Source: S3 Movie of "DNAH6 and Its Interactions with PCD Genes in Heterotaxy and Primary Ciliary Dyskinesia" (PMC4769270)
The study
The authors study DNAH6, a gene predicted to encode an inner dynein arm heavy chain, which they picked out by sequencing patients with heterotaxy (abnormal left-right placement of organs). They reduce its expression in zebrafish embryos with antisense morpholinos (MO), and in cultured airway epithelium, and examine cilia.

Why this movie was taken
It records individual cilia in Kupffer's vesicle, the ciliated structure of the zebrafish embryo involved in left-right patterning, in living embryos. Six panels, three rows of two: top left is a control MO embryo (Ctrl MO); the other five are labelled dnah6 MO. The images are greyscale high-speed videomicroscopy, with no fluorescent marker described for this movie; cilia appear as faint, low-contrast shapes. The embryos were probably at 6-8 somites (the stage given for the related flow imaging). Captured at 200 frames per second and played at 30, so about 15% of real speed; no clock is printed. Scale bar 2.5 µm (bottom right panel).

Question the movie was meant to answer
How do Kupffer's vesicle cilia move in control and in dnah6 MO embryos, and does the movement differ between panels?

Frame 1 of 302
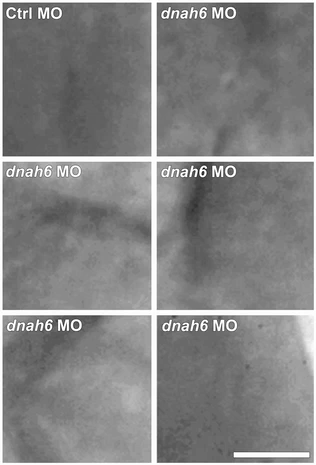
Kupffer's vesicle is a small, fluid-filled sac in the tail region of the embryo, and its lining cells each project a single cilium into the lumen. In wild-type embryos most of these cilia rotate, at about 33-40 turns per second between 3 and 8 somites, but a minority are immotile, still about 16% at 7-8 somites (PMC5608511). Together the rotating, tilted cilia drive a circling flow that biases left-sided Nodal signalling and so organ placement. The motor is the axoneme: outer dynein arms mainly supply power and beat frequency, while inner arms mainly shape the bend. DNAH6 is the heavy chain of the single-headed inner arm g (PMC11274998). Knocking down dnah6 therefore asks whether a cilium lacking this motor slows, beats with an altered stroke, or stops. Some cilia could stay nearly normal, since morpholino knockdown is often partial and varies between cells.

At this instant the control cilium is a faint, upright streak. In the knockdown embryos the best candidates for cilia are a small bright spot (top right), a pale spot under the crosswise dark band (middle left) and a faint paired streak (bottom right). The dark bands of the middle row are broad and probably cell borders. Ciliary shafts are thus probably still built after knockdown, but one frame cannot say whether any is beating.

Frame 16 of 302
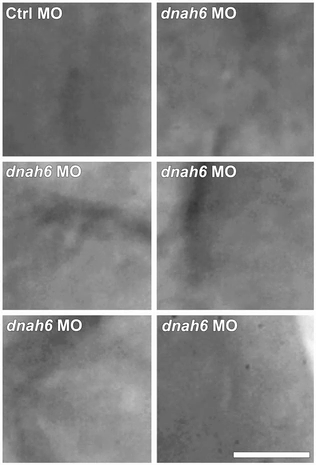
The control cilium is rotating. Within about 75 ms the end of its shaft twice darkens, swings to one side and is lost from focus, while the lower shaft stays put. That is two turns, as dynein-driven sliding bends the shaft around, and fits the rate known for this organ.

The knockdown panels are mixed. The top right cilium also moves through two cycles, its bright spot giving way to a dark mark and back. In the middle left panel a pale streak forms twice under the fixed band, about 45 ms apart, and in the middle right panel a small pale spot comes and goes beside the dark band. The bands themselves hold still and are cell borders rather than stalled cilia. In the bottom left panel a small dark mark makes one swing out and back, perhaps a cilium moving on its own slow schedule. The paired streak in the bottom right panel sharpens but keeps its place, as a nearly still shaft coming into focus would. Several axonemes are therefore driven despite dnah6 knockdown, but not all in the same way.

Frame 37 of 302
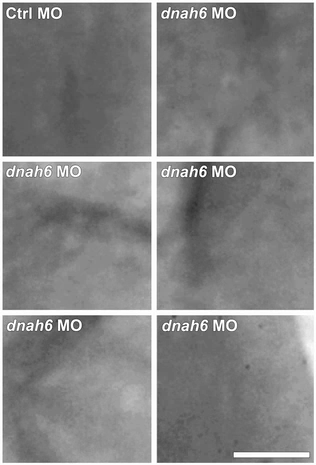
The control cilium keeps turning with a steady rhythm. Its tip darkens, swings aside and is lost about every 35-40 ms, near 27 turns per second, slightly below published wild-type averages for this organ.

Three knockdown cilia also cycle. The top right shaft alternates between a bright spot and a bent dark mark every 35-40 ms, as a cilium seen nearly end-on would while it turns. The pale streak in the middle left panel forms and fades about every 45 ms, so that axoneme is driven regularly but more slowly. In the middle right panel a compact spot returns about every 30-35 ms beside the fixed band. Regular rotation after knockdown would fit partial loss of Dnah6, or a motor set in which other inner arms and the outer arms suffice.

The bottom right streak stays in place and weakens only gradually, which looks more like slow drift in focus than beating. In the bottom left panel the small dark mark rests, so a cilium there is idle for these 105 ms.

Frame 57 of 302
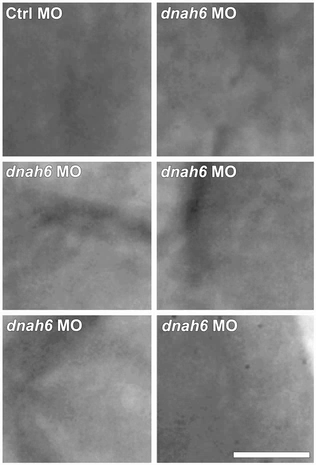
Three of the five dnah6 knockdown cilia are rotating steadily, so reduced Dnah6 does not stop the axoneme outright. In the top right panel the bright spot elongates and gives way to a bent dark mark about every 40 ms. In the middle left panel the pale streak forms under the fixed band twice, 45 ms apart. In the middle right panel the compact spot returns every 30-35 ms; it loops beside the band, showing bright only on part of its path, as a tilted shaft crossing the focal plane would.

The remaining two behave differently. In the bottom left panel the small dark mark shifts outward once and falls back within 100 ms, a movement too slow and isolated to be a turn of normal rotation. The bottom right streak keeps its shape and position, which suggests a shaft that is hardly moving.

The control shaft keeps rotating, returning every 35-40 ms. Whether the knockdown strokes that persist are misshapen is not resolved.

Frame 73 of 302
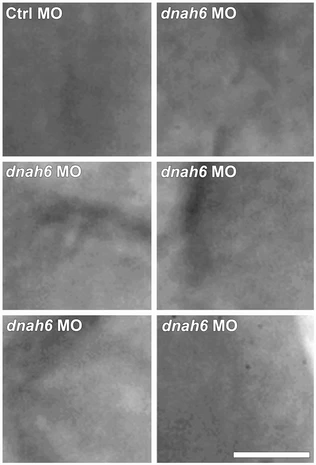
The dnah6 knockdown cilia now separate into steady and erratic movers. The top right shaft repeats one sequence, a bent dark mark, a bright spot, an elongated spot, then the dark mark again, every 40 ms (25 Hz), close to the control shaft's 35-40 ms. The middle left streak forms and fades once every 50 ms, near 20 Hz, and the middle right spot returns every 30-35 ms. Outer arms are known to set much of beat frequency, so near-normal rates would not rule out an altered stroke.

The bottom left cilium, probably the small dark mark there, does something else. It moves out, stays at the far end of its path for about 45 ms, longer than a whole turn of the control, and shows no rhythm. This looks like dyskinetic motion, in which dynein activity is not switched regularly from one side of the axoneme to the other, although a tethered granule jostled by its surroundings could look similar. The bottom right streak keeps its place.

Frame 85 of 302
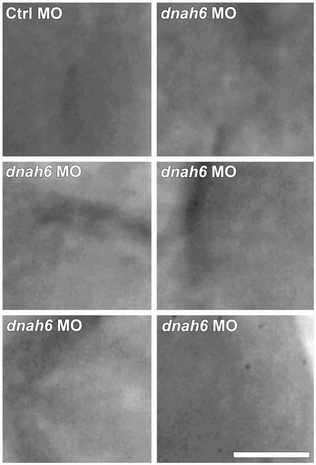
The control cilium and the top right dnah6 knockdown cilium keep nearly the same rhythm through another full cycle, so reduced Dnah6 has not clearly slowed this axoneme. The control tip darkens, swings across and is lost, then returns in 35-40 ms. The top right shaft goes from bent dark mark through bright and elongated spots back to the mark in 40 ms. Both fit roughly 25-28 Hz.

The middle left cilium is slower. Its pale streak stays out of sight for about 30 ms, then reappears and stretches to the band about 50 ms after its last full appearance. Its regular spacing so far points to a steady beat near 20 Hz rather than an uneven path. The middle right cilium is faster, its spot returning after about 35 ms.

The bottom left mark drops back from its long outward stay and then rests, so no beat follows. The bottom right streak stays in place with slowly changing contrast, as a nearly immotile shaft would.

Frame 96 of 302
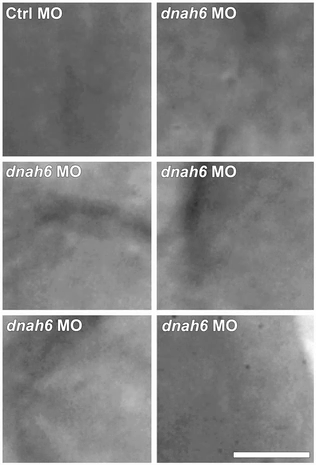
The middle right knockdown cilium keeps rotating at about 30 Hz, so steady dynein drive persists in a third dnah6 MO panel. Its compact spot brightens, slides around a small loop, thins into a faint streak and is bright again 35 ms later. The top right shaft repeats its sequence about every 40 ms and the control shaft about every 40 ms, so there is still no general slowing.

In the middle left panel the pale streak forms once more, 50 ms after the last. A second pale spot brightens farther along under the band, but it builds up gradually and stays bright while the streak comes and goes. It is therefore probably a separate object, such as material drifting into focus, and not the same shaft at the end of a wide sweep.

The bottom left dark mark swings outward again, about 125 ms after its earlier long stay, a gap far longer than one normal turn. The bottom right streak fades slightly without moving.

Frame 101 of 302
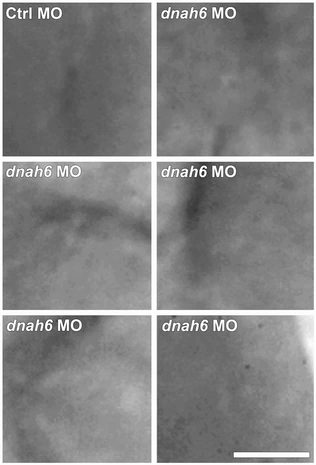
The middle left knockdown cilium is between two showings of its streak, part of its steady cycle near 20 Hz. The pale spot farther along under the band dims only slightly and stays visible while the streak is away, so it does not trade places with the streak and is not the far end of the same stroke. The cilium's own visible sweep is small, about 0.7 µm if the scale bar applies to this panel, similar to the path of the control tip.

The control tip darkens and begins its next swing, and the top right knockdown shaft goes from dark mark through bright spot to a broader pale shape, both continuing their earlier cycles. The middle right spot returns at the end, about 35 ms after its last bright showing. The bottom left mark falls back from its outward position over these 25 ms, again out of step with any regular beat. The bottom right streak stays in place.

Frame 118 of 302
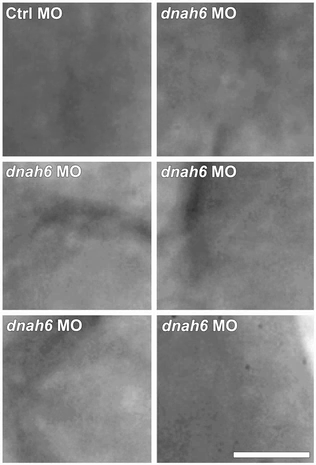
Three knockdown cilia keep rotating at their own steady rates, and the middle left one is the slowest. Its pale streak reaches the fixed band, shortens and fades, then reaches the band again about 50 ms later, near 20 Hz like its earlier returns. Weaker dynein drive could cause this: zebrafish *pih1d1* mutants, whose sperm axonemes lack inner arm c, have motile Kupffer's vesicle cilia that rotate more slowly (PMC6008050). Normal variation between cilia could do the same.

The middle right spot returns after about 35 ms, which keeps that cilium near 30 Hz. The top right shaft goes from dark mark to bright spot and back in 40 ms, while the control shaft returns in 35 ms, so neither has stalled.

The bottom left mark makes another swing, about 70 ms after its previous one and briefer, so both the timing and the size of its movements vary. The bottom right streak weakens gradually in place, which points to focus drift over a nearly still shaft.

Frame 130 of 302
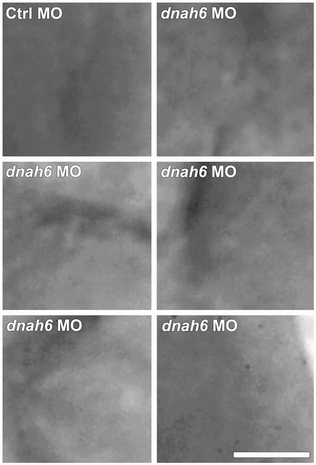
The middle left knockdown cilium completes a full cycle in about 45 ms, so its axoneme beats steadily but somewhat slower than the control's. Its pale spot stretches to the fixed band, pulls back, fades, reappears as a spot and reaches the band again. The stages between show no extra pass, which supports about 21 Hz. Reduced dynein drive could slow it, but cilia also vary naturally, and one control cilium cannot separate the two.

The control shaft and the top right knockdown shaft each repeat in 35-40 ms. The middle right spot shows twice, 30-35 ms apart, keeping near 30 Hz, so reduced Dnah6 goes with both slower and faster cilia than this control.

In the bottom left panel the dark mark makes only a weak outward swing, about 65 ms after the last. The bottom right streak has become faint but shows no displacement. Steady rotation, erratic movement and near-immobility thus coexist among the knockdown panels.

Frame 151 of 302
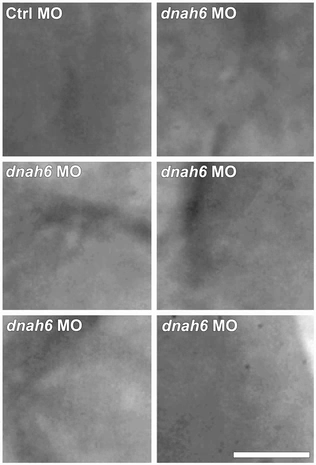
The middle left knockdown cilium completes about two more cycles in 105 ms, so its axoneme is still driven steadily at 20-21 Hz. Its pale streak reaches the fixed band, shrinks to a faint spot and returns after 45-50 ms, twice over. In *Chlamydomonas*, outer-arm loss lowers beat frequency, whereas inner-arm defects can leave frequency unchanged and reduce bend amplitude (PMC7444499). Human airway cilia lacking the same inner-arm docking protein beat about 30% slower, so a modest slowing could fit a weakened inner arm here, but natural variation remains possible.

The top right knockdown shaft repeats about every 40 ms, from bright spot to bent dark mark and back, and the control shaft also repeats about every 40 ms. The middle right spot still returns every 35 ms, though with less contrast.

The bottom left mark stays near its resting side for most of this interval, then swings out once, about 130 ms after its previous move. The bottom right streak is at its faintest, probably out of focus, and shows no displacement that would mark a beat.

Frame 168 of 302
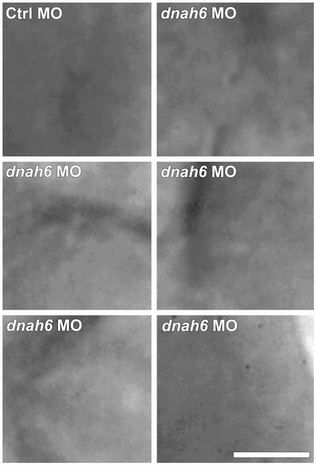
The middle left knockdown cilium is still driven through regular cycles, its pale streak reaching the fixed band, contracting to a faint spot and returning after about 50 ms, near 20 Hz. The evenness of these returns suggests that its lower rate is a stable property of this axoneme and not occasional missed strokes.

The top right shaft repeats from dark mark through bright spot to dark mark every 40 ms. The control shaft repeats every 35-40 ms and at one point shows a forked outline, its tip swung aside from the steadier lower shaft. The middle right spot returns every 30-35 ms.

The bottom left cilium, if that is what the dark mark is, swings out and then stays out for about 30 ms, the length of a whole turn of its fastest neighbour. Such unequal pauses fit a shaft whose bending is no longer switched rhythmically. The bottom right streak begins to regain contrast in the same place, without a stroke.

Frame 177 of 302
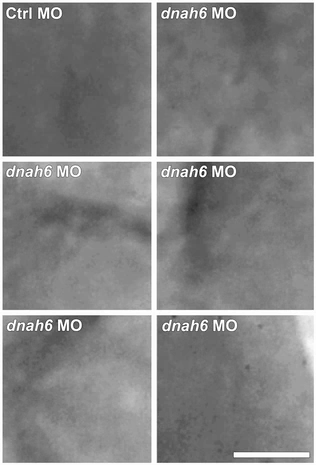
The middle right knockdown cilium rotates faster than its neighbours, so reduced Dnah6 does not slow all these axonemes. Its compact spot brightens, travels round and thins out, then is bright again 35 ms after its previous peak, still near 30 Hz.

The middle left cilium makes one pass, its streak reaching the band about 50 ms after the last full showing and then drawing out to a shorter spot. That spot is a later stage of the same turn and not an early return, so its rate stays near 20 Hz.

The control shaft narrows from forked outline to rod and swings aside again within about 40 ms, while the top right shaft goes from dark mark through bright spots back to the mark in the same time. In the bottom left panel the dark mark retreats from its long outward stay. The bottom right streak grows clearer but does not change place, as expected if a nearly still shaft drifts back into focus.

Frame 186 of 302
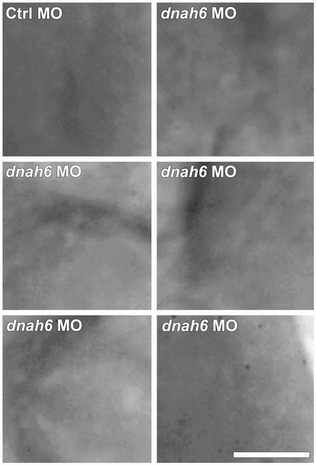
Each rotating axoneme holds to its own rhythm, so the knockdown cilia do not share one rate with the control. The control shaft repeats in about 40 ms and the top right knockdown shaft in about 40 ms, both near 25-27 Hz. The middle right spot returns in 30-35 ms, near 30 Hz.

In the middle left panel the pale streak reaches the band once, about 50 ms after its previous full showing, then fades, which keeps that cilium near 20 Hz. Rates thus spread to either side of the control, which speaks against a uniform slowing by loss of Dnah6 and leaves room for ordinary variation between cilia.

The bottom left mark swings out again and lingers, about 80 ms after its last stay, without settling into a rhythm. The bottom right streak sharpens into a light and dark pair but stays in place, so it is better read as a shaft with little or no beat than as residual rotation.

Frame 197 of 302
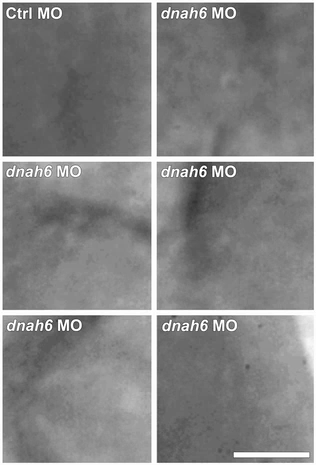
The three rotating dnah6 knockdown cilia are still driven at different steady rates. The middle left pale streak stretches fully from the fixed band, pulls back to a short spot, is lost for about 10 ms and begins to reappear at the band 45-50 ms after it was last at that stage, again near 20 Hz. The middle right spot returns after about 35 ms, near 30 Hz.

The control shaft goes from rod through forked outline and back in about 35-40 ms, and the top right knockdown shaft passes through bright spot, bent dark mark and bright spot again in about 40 ms, so reduced Dnah6 still shows no general slowing.

The bottom left mark rests for most of this interval and starts outward at its end. The bottom right streak is present throughout in the same place, with only gradual changes in contrast. A shaft that stays in view this long is probably not rotating.

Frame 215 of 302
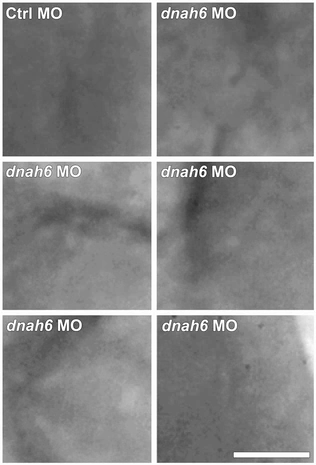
Three dnah6 knockdown axonemes keep rotating. The middle left streak forms and fades about every 45-50 ms (20-21 Hz), the top right shaft alternates between bright spot and bent dark mark about every 40 ms, and the middle right spot returns every 30 ms. The control shaft swings and returns every 35-40 ms, so none has stalled.

The bottom right cilium is one of the clearest immotile candidates. Its narrow pale streak stays recognisable for most of the interval, changing slowly in strength and hardly in position. A shaft rotating at the rate of its neighbours, even through a small arc, would shift or flicker within each 30-50 ms, and none of that is seen. Wild-type vesicles also contain some immotile cilia (PMC5608511), so this one need not be stopped by knockdown.

The bottom left mark swings out and stays out for 30-35 ms before falling back, another slow, irregular movement where a rotating cilium would have completed about one turn.

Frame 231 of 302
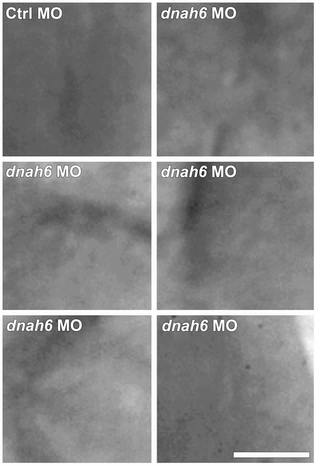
The control cilium and the top right *dnah6* knockdown cilium again keep nearly the same rhythm, so this axoneme still cycles at a near-control rate with reduced Dnah6. The control shaft's tip swings aside and returns every 35 ms, and the top right shaft goes from elongated bright spot through dark mark and back in about 40 ms, both near 25-28 Hz.

The middle left cilium stretches to the fixed band, fades, and reaches it again after about 50 ms, keeping to 20 Hz. The middle right spot shows twice, about 35 ms apart, keeping near 30 Hz.

The bottom right streak stays in the same place for the full 80 ms, at its best contrast, without the to-and-fro displacement that beating would give. It is probably a nearly stalled shaft. The bottom left mark creeps outward over about 60 ms, far slower than any stroke in the rotating cilia.

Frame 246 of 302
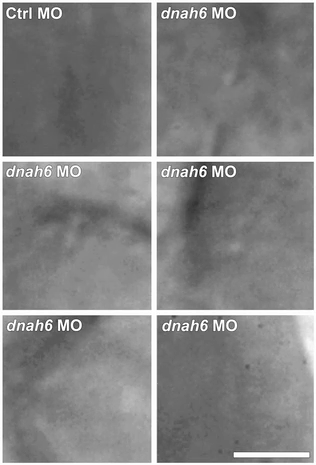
The middle right knockdown cilium shows a clear rhythm, so its axoneme is being driven repeatedly despite reduced Dnah6. Its compact spot appears beside the dark band, is lost, and returns every 35 ms through three showings. Between them the spot thins into a streak on the other side of a small loop, so one return is one turn, near 29 Hz.

The middle left streak fades, reappears as a faint spot, lengthens to the band and repeats about every 45-50 ms. The control shaft returns every 35-45 ms, and the top right shaft every 40 ms, from bright spot through dark mark and back.

The bottom right streak shifts slowly sideways by about 0.1-0.2 µm and loses contrast over tens of milliseconds, as slow drift of a passive shaft would look. The bottom left mark holds its outward position, drops back and makes one brief, weaker swing 40 ms later. This gap falls within the range of the rotating cilia, but the others are much longer, so no beat is established.

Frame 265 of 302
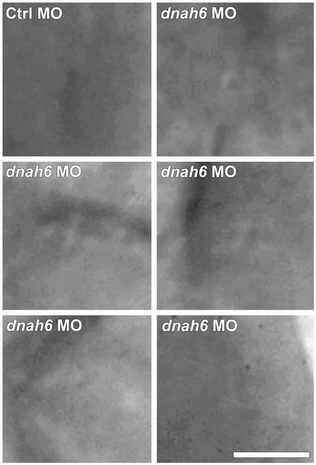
The middle left *dnah6* knockdown axoneme is still driven in a steady rhythm of 20-21 Hz. Its streak reaches the fixed band, shortens, stretches out again after about 45 ms, fades to a faint spot and reaches the band once more about 50 ms later.

The top right knockdown shaft repeats every 35-40 ms and the control shaft every 35-40 ms, passing between narrow rod and forked outline. The middle right spot returns weakly about every 35 ms, so that cilium keeps its rate near 30 Hz though less of its path is in focus. Reduced Dnah6 therefore causes no evident general slowing.

The bottom right streak fades gradually without a regular return, so nothing shows that cilium beating. The bottom left mark rests for most of the interval and then swings out once, more than 100 ms after its last movement. Its silence between swings separates it from the rotating cilia, which never skip a turn.

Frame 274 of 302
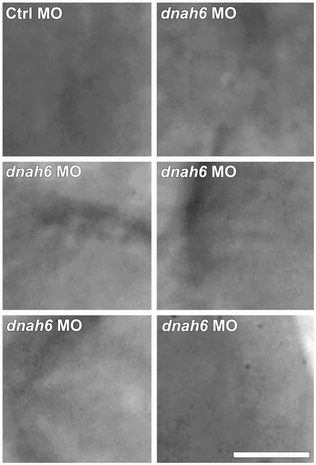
The middle left *dnah6* knockdown axoneme completes another full cycle in about 50 ms, keeping to 20-21 Hz. Its pale streak begins at the fixed band, draws back to a spot, fades for roughly 20 ms and stretches toward the band again. With this many regular returns, its dynein drive looks steady.

The control shaft goes from forked outline through a narrow rod back to a faint fork in 35-40 ms, and the top right knockdown shaft returns to its elongated bright spot in about 40 ms, so both are near 26-27 Hz. The middle right spot, though weak, returns after about 30 ms. The middle left cilium is therefore slower than these, but with a single control cilium this could still be natural variation.

The bottom left mark falls back from its last swing and rests. The bottom right streak stays faint and in place, with no repeating change that would mark a beat.

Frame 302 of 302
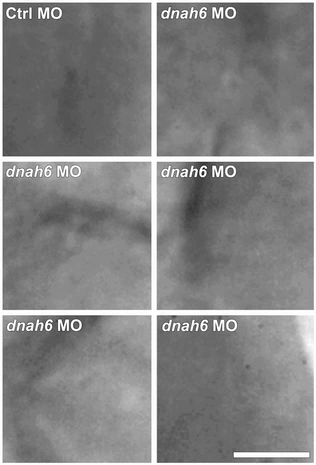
Three *dnah6* knockdown axonemes are still rotating over these last 140 ms. The top right shaft goes from elongated bright spot to dark mark and back every 35-40 ms, the middle left streak forms under the fixed band every 45-50 ms, and the middle right spot returns every 30-35 ms. The control shaft keeps swinging and returning every 35-40 ms.

The bottom left mark makes two swings about 45 ms apart and starts a third at the end, its closest approach to a rhythm, but its earlier gaps of up to about 200 ms show that this is not sustained. The bottom right streak stays faint and nearly still.

Over the whole 1.5 s, knockdown has not abolished beating, but the panels differ: three cilia rotate steadily, at about 26, 21 and 31 Hz against 27 Hz in the control, one moves erratically, and one hardly moves. Partial knockdown, differing between cells, could explain this, as could the minority of immotile cilia that normal vesicles contain. If many cilia in a vesicle behaved like the last two, flow would fall; flow itself is not recorded here.

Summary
Kupffer's vesicle cells each project one cilium, most of them motile. From other work, these cilia rotate through dynein-driven microtubule sliding, and together they drive the flow that biases left-right patterning. Outer arms mainly set power and frequency; inner arms mainly shape the bend, and DNAH6 is the heavy chain of inner arm g (PMC11274998).

Over 1.5 s, the control cilium rotated steadily at about 27 Hz, its tip swinging aside and returning every 35-40 ms. Three dnah6 knockdown cilia also cycled without missing a turn: the top right at about 26 Hz, the middle left at about 21 Hz, and the middle right at about 31 Hz. Each held its rate throughout. The bottom left panel instead showed a small dark mark, probably a cilium, that swung out by up to about 0.9 µm at irregular intervals of about 40 to 200 ms, sometimes staying out for 30-45 ms. The bottom right streak, probably a cilium, changed contrast and drifted slightly but did not beat. No panel switched from one behaviour to another.

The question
The movie answers this in part. The control rotates regularly. Motion does differ between knockdown panels: three cilia rotate much as the control does (for example frames 73-96), one probably moves erratically (frames 58-73, 162-210 and 228-265), and one is nearly immotile (frames 198-231). Rates of the rotating cilia spread to both sides of the control, so there is no uniform slowing; knockdown goes instead with a mixture of rotating, irregular and stalled cilia. Two limits remain. There is one control cilium, and wild-type vesicles also hold immotile cilia, about 16% at 7-8 somites (PMC5608511), so five cilia cannot show that knockdown caused the abnormal two. The scale bar is drawn in one panel only, and repeated frames in the file leave about 4% uncertainty in the rates. Fine differences in stroke shape are not resolved.

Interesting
First, the bottom left movement is slow and aperiodic, where every rotating cilium repeats to within a few milliseconds. Loss of an inner arm that helps coordinate bending could make switching between opposite sides of the axoneme irregular. In zebrafish mutants for other dynein assembly factors, Kupffer's vesicle cilia have likewise been sorted into rotating, irregular and immotile classes (PMC6008050). Moderate confidence in the irregular motion, lower that the mark is a cilium and not a tethered granule. Test: label axonemes, trace shafts in three dimensions, and rescue with dnah6 RNA.

Second, neighbouring behaviours range from steady rotation to near-immobility under the same knockdown. Uneven morpholino dose could leave some axonemes with enough Dnah6, or the still cilium could be one of the normal immotile minority. Moderate confidence in the range, low in its cause. Test: score many cilia per embryo with a dose tracer, beside controls of the same stage and genetic mutants.

Third, rotation of some cilia may not be enough for flow. In the study's bead movie, beads circle in the control vesicle, but in the dnah6 MO vesicle they show no comparable circulation. Too few effective cilia, a wrong tilt or a weakened stroke at normal frequency could each explain that; this movie cannot choose. Low to moderate confidence in any link, since these are different embryos. Test: measure the fraction of rotating cilia, their tilt and the bead flow in the same vesicle.

